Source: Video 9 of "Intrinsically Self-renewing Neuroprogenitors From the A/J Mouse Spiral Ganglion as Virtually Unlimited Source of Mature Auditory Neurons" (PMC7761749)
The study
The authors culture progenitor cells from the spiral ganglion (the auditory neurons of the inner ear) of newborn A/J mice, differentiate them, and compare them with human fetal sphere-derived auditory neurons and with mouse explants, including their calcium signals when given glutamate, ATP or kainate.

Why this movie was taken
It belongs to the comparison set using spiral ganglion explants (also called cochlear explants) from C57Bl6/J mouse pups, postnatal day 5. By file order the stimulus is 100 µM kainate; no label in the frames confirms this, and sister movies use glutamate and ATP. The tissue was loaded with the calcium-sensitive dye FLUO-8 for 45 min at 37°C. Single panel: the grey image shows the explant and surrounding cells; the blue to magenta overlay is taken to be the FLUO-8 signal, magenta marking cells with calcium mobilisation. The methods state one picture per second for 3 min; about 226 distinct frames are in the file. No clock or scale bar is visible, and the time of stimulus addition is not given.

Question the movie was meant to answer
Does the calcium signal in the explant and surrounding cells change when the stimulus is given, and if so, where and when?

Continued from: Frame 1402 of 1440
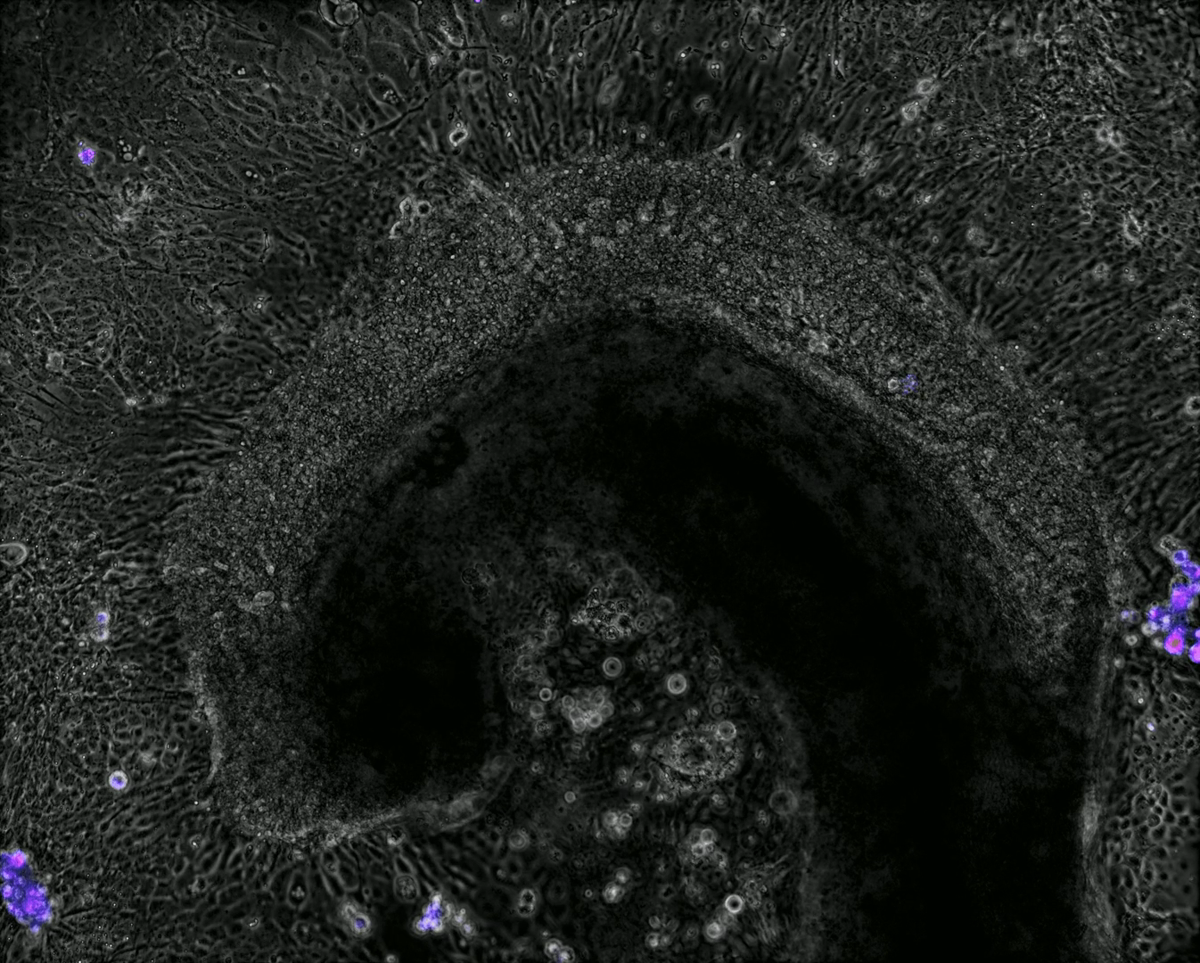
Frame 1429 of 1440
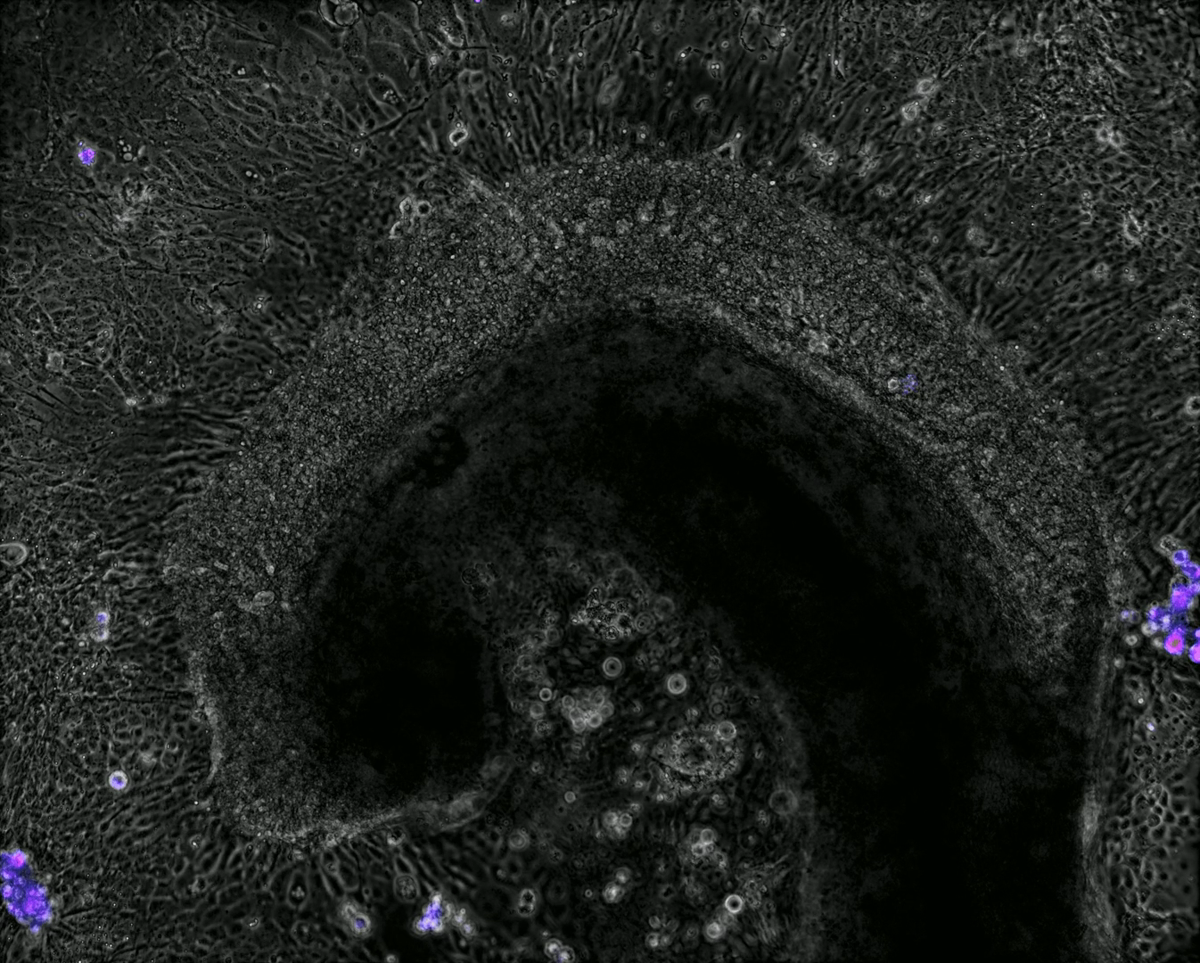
The culture ends with the outer-flank cluster and the small cell next to it still holding raised calcium and the rim cell almost back to rest. Both frames carry the same last camera image, so no further entry or clearance can be read. Without a marked addition time, a vehicle control or a receptor blocker, the few responses cannot be firmly assigned to kainate, and the silent visible outgrowth may lack kainate-sensitive receptors or respond below threshold.

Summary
In this P5 cochlear explant, neurons would be expected to answer kainate, the probable stimulus, by depolarising and taking up calcium; glia may respond through their own receptors or to released ATP. The file contains only 29 camera images, each held for about 50 frames. At the stated one image per second that is about half a minute; spread over the stated three minutes it would be about six seconds per image, so intervals are best counted in images. For the first eight images only scattered cells outside the rim carried FLUO-8 signal above threshold. In the ninth, one cell in the outer-flank cluster began to rise, and it climbed steeply in the tenth, when the dish also jumped, possibly around stimulus addition. One rim cell then fired a transient that peaked three images after the jump, halved within about two more and sank to about an eighth of its peak rise by the end. From about seven images after the jump, calcium spread cell by cell through the cluster, toward the explant and to its lower edge, with the earlier cells declining as later ones peaked. The lower-edge cell peaked twelve images after the jump and kept about four fifths of its rise. Late on, a small cell between cluster and explant edge joined. The rest of the visible rim and carpet stayed below threshold.

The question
Partly answered. Calcium changed in a few cells around and after the dish movement: compare frame 451, where the rim cell is dark, with 652, where it is already past its peak, and 1402, where it is nearly at rest; follow the cluster through 700, 880, 952 and 1150. The early responses, in the rim cell and the first cluster cells, came within about three images of the jump and fit a stimulus best. The later cluster responses were staggered and probably secondary. The explant did not show a shared early rise. In the sister explant movies ATP, and in another glutamate, are accompanied by calcium signals in many surrounding cells, so such cultures can report a broad response, although dishes and display settings differ. Addition time is unmarked, and the first cluster cell started one image before the jump, so a causal link to kainate is unproven. The jump changed the field of view, so the clump beyond the explant's lower edge has no baseline. Core neurons could not be assessed.

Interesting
First, one rim cell fired a slowly recovering transient while its immediate neighbours stayed dark. It may be a rare accessible neuron with kainate-sensitive receptors: in isolated spiral ganglion cells, those without neurites did not respond to glutamate (PMC13162952), which could explain why responders are rare. I am confident of the time course in images, but not of its identity. Neuronal staining after imaging, an AMPA/kainate receptor blocker and a membrane-integrity dye would test it.

Second, the cluster's calcium passed from cell to cell at about half a cell diameter per image, while the cell outlines stayed in place. This suggests local ATP or gap-junction signalling; in neonatal cochlea, rises between inner border cells also travel slowly and die out after about three cells (PMC8455828). Confidence is high for the order and low for the mechanism. Apyrase, P2 receptor and gap-junction blockers and vehicle-only controls would test it.

Third, neighbouring cluster cells cleared calcium very differently: upper and middle cells lost about half of their rise while the lower-edge cell kept most of its own. Continuing entry, larger stores or injury could cause this. Confidence is moderate for the difference, since the display scale is not linear, and low for the cause. Removing external calcium, depleting stores and using a ratiometric dye would help.

